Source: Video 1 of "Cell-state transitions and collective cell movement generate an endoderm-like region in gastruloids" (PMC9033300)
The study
The authors grow gastruloids, 3D aggregates of mouse embryonic stem cells, usually from about 50-60 cells per well, in medium with Activin and FGF throughout. Some aggregates also get a pulse of Chiron (Chi, a Wnt agonist) from 48 to 72 h after plating; controls do not. They study how an initially unpatterned group of cells becomes organised into germ-layer regions, looking at shape, gene expression and cell movement.

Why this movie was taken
It is part of the basic description of aggregate shape after the Chi pulse. The text cites it for Chi-exposed aggregates; the caption itself does not state treatment or cell line. It is transmitted light only (called bright-field), with no fluorescent marker. One field is shown: an aggregate near the centre, with parts of others at the edges, apparently in the round microwells (400 µm) described in the methods. The movie covers 72 to 96 h after plating; no clock is printed and the frame interval is not stated. Scale bar 100 µm.

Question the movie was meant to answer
What happens to the overall shape of the aggregates during the day after the Chi pulse, and when?

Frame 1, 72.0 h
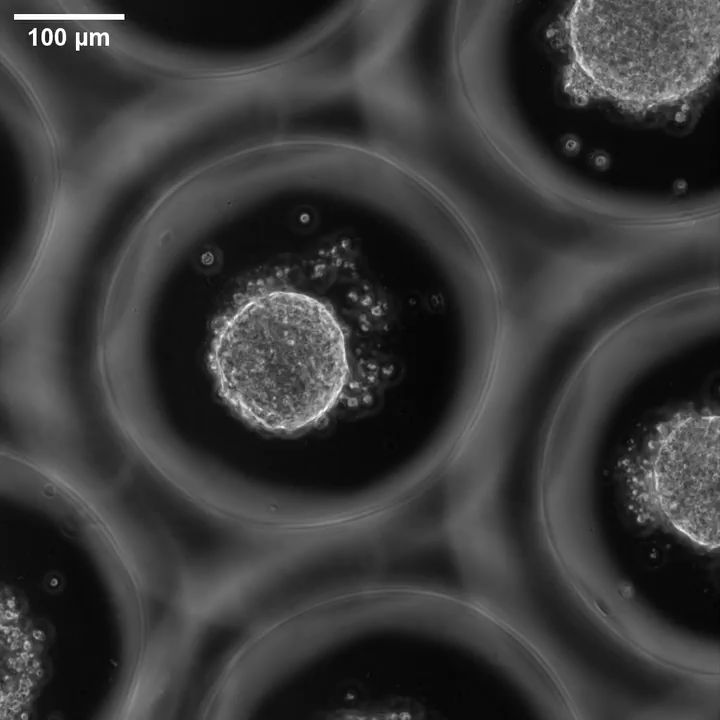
The system is a gastruloid: some 50-60 mouse embryonic stem cells that have stuck together, probably through E-cadherin, and multiplied without the extraembryonic tissues that would pattern them in an embryo. Activin and FGF support an epiblast-like state primed for germ-layer choice. Wnt activation by Chi, the agonist pulse this aggregate presumably received from 48 to 72 h, pushes such cells toward primitive-streak-like fates, switching on Brachyury and, in many contexts, loosening E-cadherin adhesion. Transmitted light alone carries no fate marker, but the study's E-cadherin-GFP recording shows this same aggregate. The test is whether a ball of cells given a uniform signal keeps its symmetry or builds an axis of its own.

At 72 h the central aggregate is still nearly spherical, about 120 µm across, with no pole or protrusion. Its cells are packed tightly enough that their borders blur together, and a smooth, sharp margin suggests a cohesive surface under tension, which would round the aggregate like a droplet. The inside is already less symmetric than the outline: the E-cadherin recording shows one bright patch about 20 µm off centre in an otherwise dim mass. Those cells have probably kept E-cadherin while most others lost it; in the study's 48-72 h recording of other aggregates the signal fades during the pulse. Loose round cells and fragments cling to the surface or lie beside it, mostly on one flank; they are probably dying or never-incorporated cells, so their lopsided spread need not mean polarity. The neighbouring aggregates whose outlines are visible also look rounded, though they are cropped.

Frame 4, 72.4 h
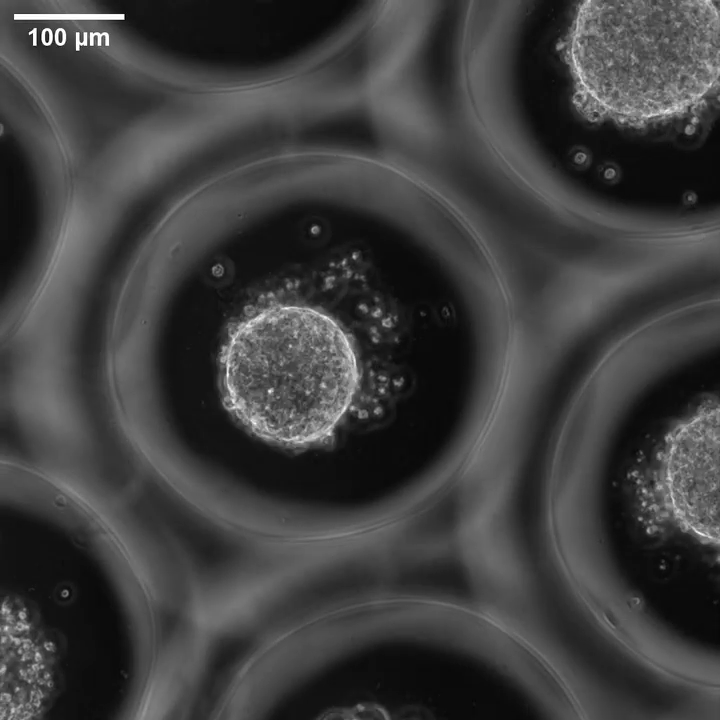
The gastruloid does not visibly change shape over these 20-odd minutes. The central aggregate remains a cohesive ball with a smooth margin and no favoured pole, and its apparent displacement is stage drift, since the well wall shifts with it. This stability fits surface tension from adhesion and cortical actomyosin still holding the tissue round. If Chi has changed gene expression or weakened adhesion, neither has yet produced asymmetry in the outline, though a round outline cannot rule out fate differences already emerging inside.

The fine interior texture differs between frames, so cells may be jostling within the ball, but a slight focus change could look the same and no cell can be followed. The loose round cells largely keep their arrangement beside the aggregate, showing no clear migration or rejoining, which fits the view that most are dead or passive.

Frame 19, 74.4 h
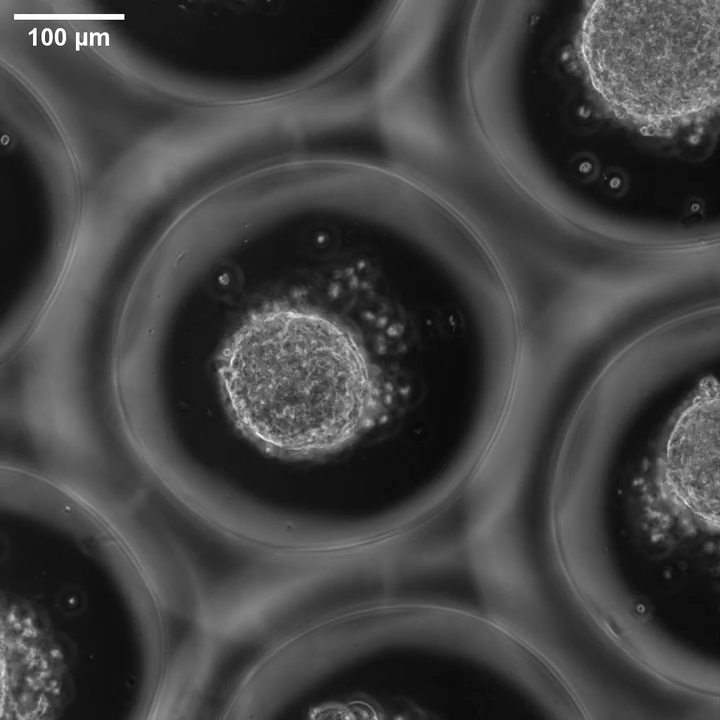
The gastruloid is enlarging while keeping its near-spherical shape, and faster than cell division alone would predict. The central aggregate's diameter rises from roughly 120 to 130 µm over two hours, a volume gain of about a quarter if it remains a sphere. Mouse embryonic stem cells in serum medium take about 11-14 h per cycle (PMC6541595), so division would supply perhaps half of that; slight flattening, looser packing, incorporation of adhering cells or a focus change could supply the rest. It widens on both flanks rather than at one pole, so this is not axial elongation.

Its margin is now less smooth, with shallow irregularities and a small cell cluster projecting from one flank. Surface cells are probably rounding, dividing or rearranging; weaker adhesion after Chi is possible, but the blurred texture prevents a firm choice. Cohesion still dominates, because the outline stays closed and compact.

The neighbouring aggregate, partly cropped, shifts slightly away from and back toward the centre of the field relative to its own well wall. It is therefore not anchored, and it is probably carried or rolled passively. The central aggregate shows no sign of rolling: in the E-cadherin recording its bright patch stays about 20 µm off centre in nearly the same direction.

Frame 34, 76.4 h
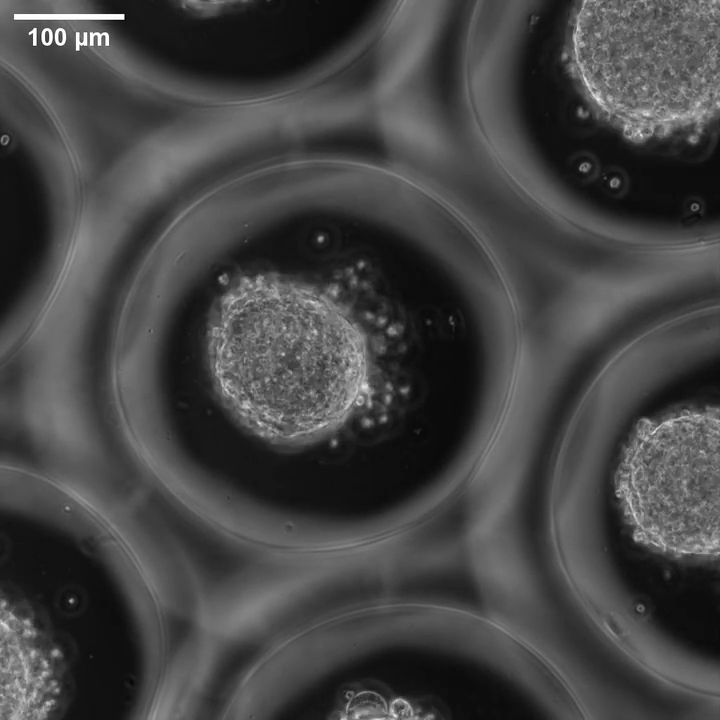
The gastruloids are still compact, rounded masses, but they are moving over the well floor. The central aggregate shifts about 20 µm while its well wall and most of the loose cells beside it stay put. The neighbour beyond its debris-laden flank travels roughly 30 µm over the two hours and ends up over the debris that lay next to it, while round cells now stud its rim. It may be rolling and picking up debris, although surface cells could also be blebbing or being shed. The cause of the movement is unclear: passive drift or a shifting centre of mass could do it, as could traction by surface cells.

The central aggregate has grown to roughly 140 µm across and is slightly broader toward one shoulder, where a ragged fringe of cells has appeared. A sphere growing this much since 72 h would gain about 60% in volume, more than 11-14 h cell cycles would supply, so some of the widening is probably spreading or looser packing. The shoulder is unlikely to be just a new view of a rolling ball, because the E-cadherin-rich patch in the companion recording keeps its direction and stays 14-20 µm from the centre. The shoulder lies on the side away from that patch, so it may be edge cells spreading rather than the start of a pole.

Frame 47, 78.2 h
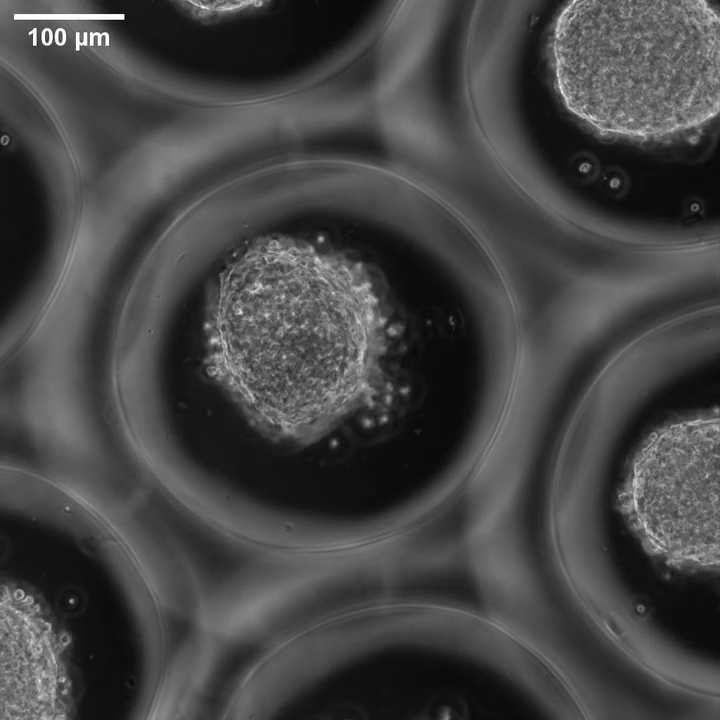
The central gastruloid is losing its round outline. Its compact core lengthens from about 140 to 170 µm along one axis while its width stays near 140 µm. The change builds gradually as the ragged shoulder advances and the opposite end holds roughly in place. Directed rearrangement or outward movement of cells at that end would fit this better than division alone, which should enlarge a ball more evenly. A large tilt is unlikely, because the E-cadherin-rich patch in the companion recording stays within about 20 µm of the centre and turns by little more than 10 degrees. The advancing end is the one away from that patch, so the stretch is not being led by the E-cadherin-rich cells.

A thin, translucent skirt now surrounds much of the core, with angular corners and a straight edge near the stationary end. Peripheral cells are probably spreading on the well floor, with the skirt under tension between attachments. If so, traction rather than axis formation could be stretching the tissue.

The visible parts of the neighbours remain rounded, and the one beyond the debris-laden flank has a smoother rim. Elongation is therefore not synchronous, and the long axis cannot yet be read as a fate axis.

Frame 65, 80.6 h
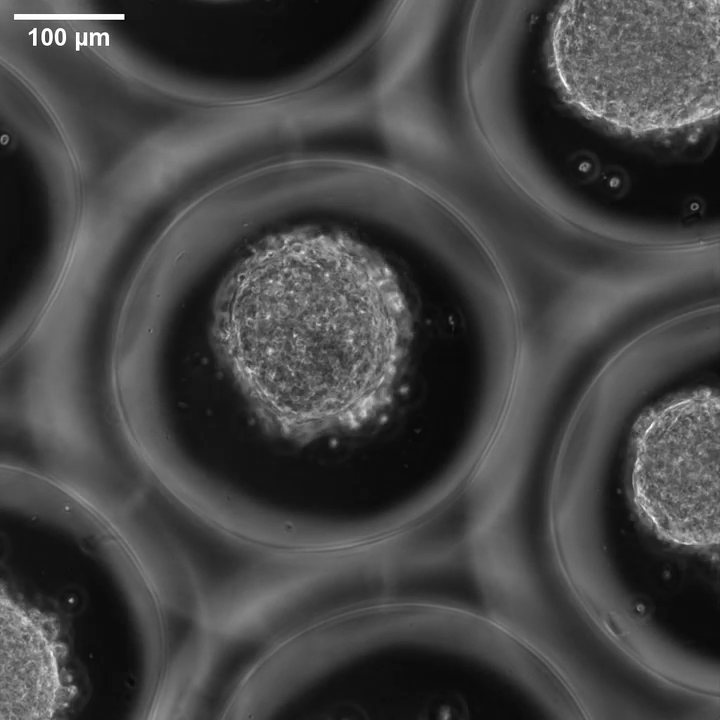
The central gastruloid has rounded up again, so the elongation of the last interval did not last. Its core widens from about 140 to 155 µm while its long axis stays near 170 µm, and the straight-edged skirt gives way by about 79.8 h to a ragged fringe around most of the core. This weakens my preference for directed rearrangement: transient stretching by attached edge cells now fits better than a stable axis. Tissue tension probably restored the round form once traction relaxed. A roll would be a poor explanation, because the E-cadherin-rich patch in the companion recording stays 13-18 µm off centre and keeps its direction while the outline rounds.

The core also shifts roughly 20 µm toward its debris-laden flank, covering loose cells while others there stay put. Part of the fringe may therefore be debris it has run over, the rest loosely held or blebbing surface cells.

The neighbour beyond that flank moves within its well and loses its visible rim cells between 80.2 and 80.6 h, fast enough to suggest that it turned. All visible outlines remain rounded, with no lasting pole.

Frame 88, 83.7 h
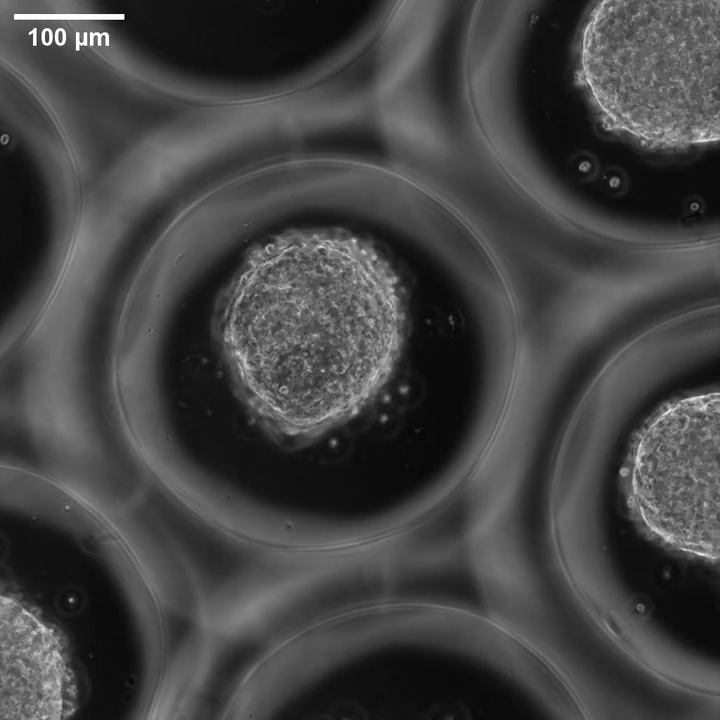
The central gastruloid is becoming slightly pear-shaped, and its E-cadherin-rich cells are shifting toward the narrowing end. Its core is still about 155 µm wide, but its length creeps from about 170 to 180 µm as the end nearest the observed debris narrows into a blunt wedge, most evident from about 82.2 h. Over the same interval the bright patch in the companion recording moves from about 18 to 28 µm off centre, toward that wedge. Outward movement of those cells, or of the tissue around them, could produce both changes; a slow roll carrying the patch toward the rim could contribute. After the earlier reversal the taper is only a candidate pole, but the patch makes it a better one than outline alone.

The ragged fringe shrinks to a thinner, smoother rim, while several round cells on the debris-laden flank become clearly separated from it. Some of the fringe was therefore probably overlying debris, now uncovered as the edge withdrew. Surface cells may also have been pulled in by cohesion, or shed.

The neighbour beyond that flank stays smooth and broadly rounded as it shifts about 15 µm past stationary loose cells and partly back, which argues for movement of the whole aggregate rather than shape change. No visible neighbour shows a clear matching taper, so any symmetry breaking in outline is not yet shared.

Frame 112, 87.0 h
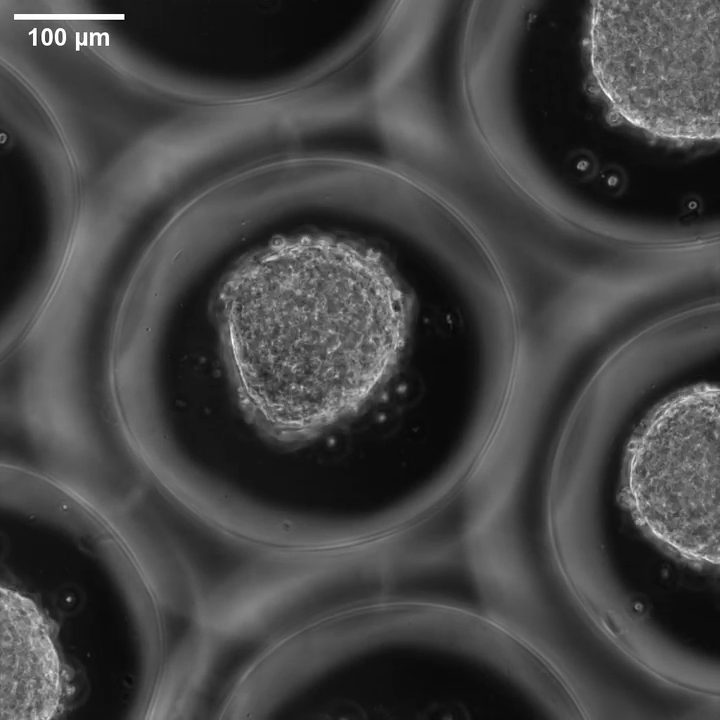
The central gastruloid is holding its asymmetry rather than rounding back up. Its tapered end still points the same way relative to the stationary loose cells, about five hours after the taper became evident, already longer than the earlier elongation lasted. The E-cadherin-rich patch in the companion recording meanwhile moves from about 28 to 42 µm off centre and now occupies that end. Persistence and patch together strengthen the case for a pole, though a slow roll could carry the patch outward too. The core is not lengthening, though: it stays near 160 by 180 µm, so any new cells are not visibly extending an axis and could be adding depth or packing more tightly.

One flank beside the tapered end straightens into a smooth, sharply defined edge by 87.0 h, while small round cells stud the broad end. Actomyosin tension along that flank could flatten it, but so could lingering attachment to the floor, since a thin fringe remains at the tip.

The neighbour beyond the debris-laden flank stays rounded, with a few rounded cells bulging from its rim. Another neighbour shows a straighter side, but it is too cropped to call polarised.

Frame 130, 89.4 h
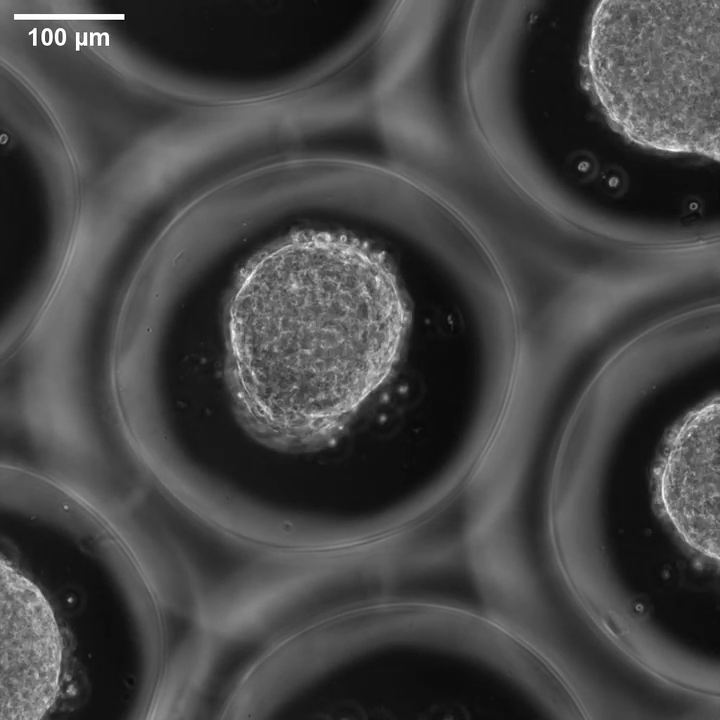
The central gastruloid keeps its asymmetry, but the form of that asymmetry is changing. Its compact core rounds off into a short oval about 155-160 µm across, losing the angular shoulder and straight flank seen at 87.0 h, so that flank was probably a transient tension line or attachment. Meanwhile a dimmer, softer-edged cap of cells becomes prominent at the formerly tapered end from about 88.6 h. By 89.4 h it reaches roughly 30 µm past the sharp core edge, bringing the total length to about 200 µm.

The cap occupies the same end as the taper, which keeps that end the best candidate pole. Its dim look should not be read as lost adhesion: in the companion recording the E-cadherin-rich patch, now about 50 µm off centre, spans the adjoining core edge and reaches into the cap. The cap may therefore include cells that have kept E-cadherin, bulging out below the plane of focus. A slow tilt bringing a lower part of the aggregate into profile would look similar, and adhesion alone does not assign a fate.

The neighbour beyond the debris-laden flank stays rounded as it moves about 30 µm away, mostly after 88.6 h, so no shared elongation is evident.

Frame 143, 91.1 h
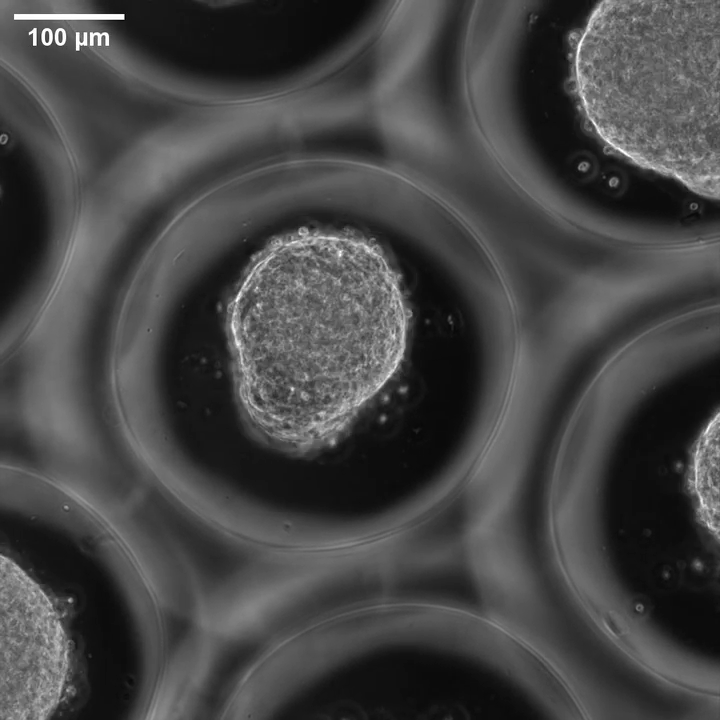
The central gastruloid is gathering its dim cap into the main body, making a blunt lobe at the same end. The sharp core edge that separated them fades by about 89.7-89.9 h, and the former cap then shows cell-scale texture continuous with the core. A shallow concavity forms on one flank between lobe and body, clearest by 91.1 h. Total length stays near 195-200 µm and width near 158 µm, so the tissue is reshaping rather than extending. The lobe is where the E-cadherin-rich cells lie: in the companion recording their patch moves from about 50 to 60 µm off centre and fills much of that end. Local compaction of these cells or rearrangement could build the lobe, though tilting that brings a lower lobe into focus remains possible. The recurring asymmetry supports a pole, marked by adhesion rather than by an identified fate.

The larger neighbour begins to show a similar form: as it advances toward stationary loose cells, a paler bulge with a shallow step appears at one end of its straightened side from about 90.6 h. Cropping and movement still limit how much can be read from it. The neighbour beyond the debris-laden flank withdraws another 30 µm or so as a rounded mass.

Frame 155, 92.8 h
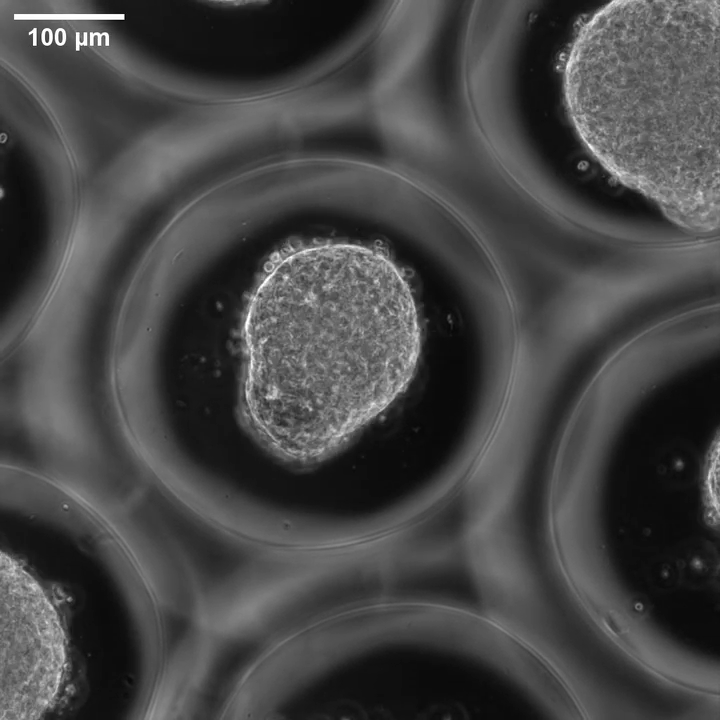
The central gastruloid is setting up a lobe that differs from the body in texture as well as in outline. From about 92.4 h a darker patch with a small bright cluster appears inside the lobe, while the body keeps an even, dense grain. Total length rises from about 200 to 210 µm with width near 160 µm, so there is now slight extension, and the flank concavity persists as a shallow notch. The dark patch lies within the E-cadherin-rich region of the companion recording, now about 65 µm off centre, so the lobe's cells probably adhere and pack differently; local cell death or thinner tissue could also darken it. The whole aggregate shifts about 10-15 µm, covering loose cells beside it, while rounded cells stand out along its broad end, perhaps shed or loosely attached.

The larger neighbour's bulge grows into a blunt lobe with a shallow notch. That end advances about 30 µm, the adjoining flank only about 10 µm, overrunning a stationary loose cell. Rolling could contribute, but a similar shape in a second aggregate makes symmetry breaking across wells more plausible. The neighbour beyond the debris-laden flank is too cropped to judge.

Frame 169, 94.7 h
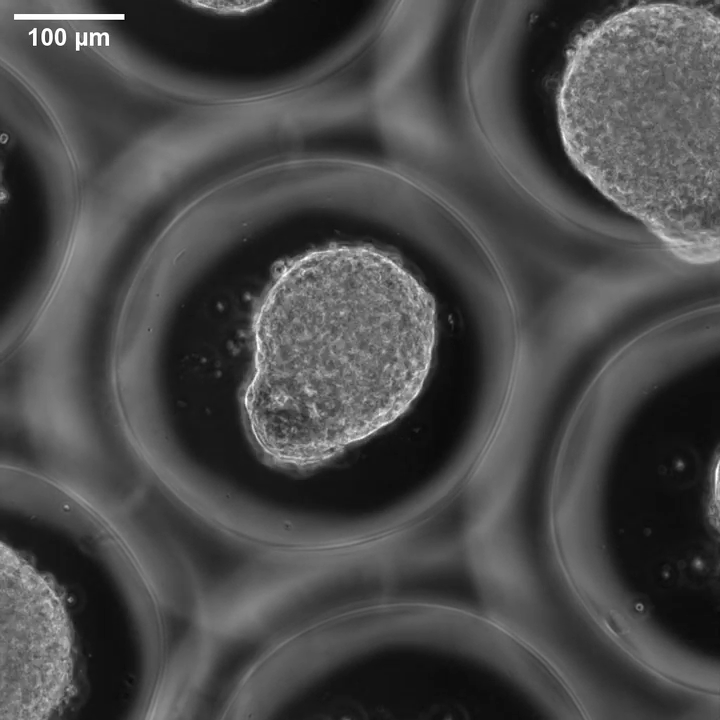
The central gastruloid is sharpening the division between lobe and main body. The shallow notch deepens from about 93.0 h into a clear indentation, as the body shifts roughly 15 µm away from stationary loose cells while the lobe tip stays nearly in place. A fainter step also shows at times on the opposite flank. End-to-end length rises only slightly, from about 210 to 220 µm, with the body still about 160 µm wide. Two populations differing in cohesion would tend to form such a boundary, and the companion recording supports this: the lobe holds the E-cadherin-rich patch, about 70 µm off centre and brightening against a dim body. Whether adhesion or tension drives the indentation is not shown, and lobe attachment or tilting could contribute. The lobe's darker, coarser patch spreads and grows more mottled; it could be differently packed cells, thinner tissue or dying cells. Fewer rounded cells stud the broad end, which probably shed or reabsorbed some.

The larger neighbour keeps its lobe and notch as the lobe edge advances past the well outline. Part of this is whole-aggregate drift, since its opposite margin moves the same way, but the persistent lobe strengthens the case for symmetry breaking in both.

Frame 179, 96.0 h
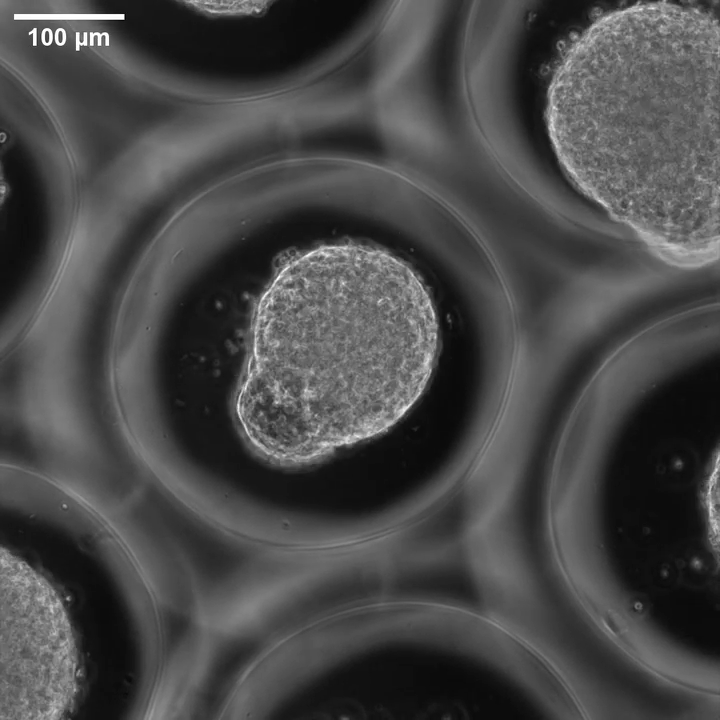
The central gastruloid is setting its lobe apart as a distinct domain, with almost no lengthening: it ends about 220 µm long, with the body about 165 µm wide. The flank indentation partly flattens around 95.1-95.3 h and then returns, while the smaller step on the opposite flank becomes steady. A boundary seen from both sides fits a neck around the lobe, and weakens the idea that floor attachment or tilting alone makes the notch. The lobe's texture is now coarser and darker than the body's, and in the companion recording it coincides with the E-cadherin-rich patch, brighter against the body than at any earlier time. The body therefore looks like the tissue that lost E-cadherin, and the lobe like a group that kept or regained it; this argues against a lobe of streak-like cells that have shed their adhesion. Another 96 h aggregate stained in this study also has E-cadherin-outlined cells grouped near one end in a specimen stained for FoxA2, so an endoderm-like fate is possible but untested here.

The larger neighbour keeps its blunt lobe while shifting about 10 µm, with round cells on its rim.

Over the day, the central aggregate grew as a ball, deformed reversibly near 78 h, then held an asymmetry from about 82 h that became a lobe after 91 h. This looks like symmetry breaking around a patch of E-cadherin-rich cells that was off centre at 72 h, with only modest elongation by 96 h.

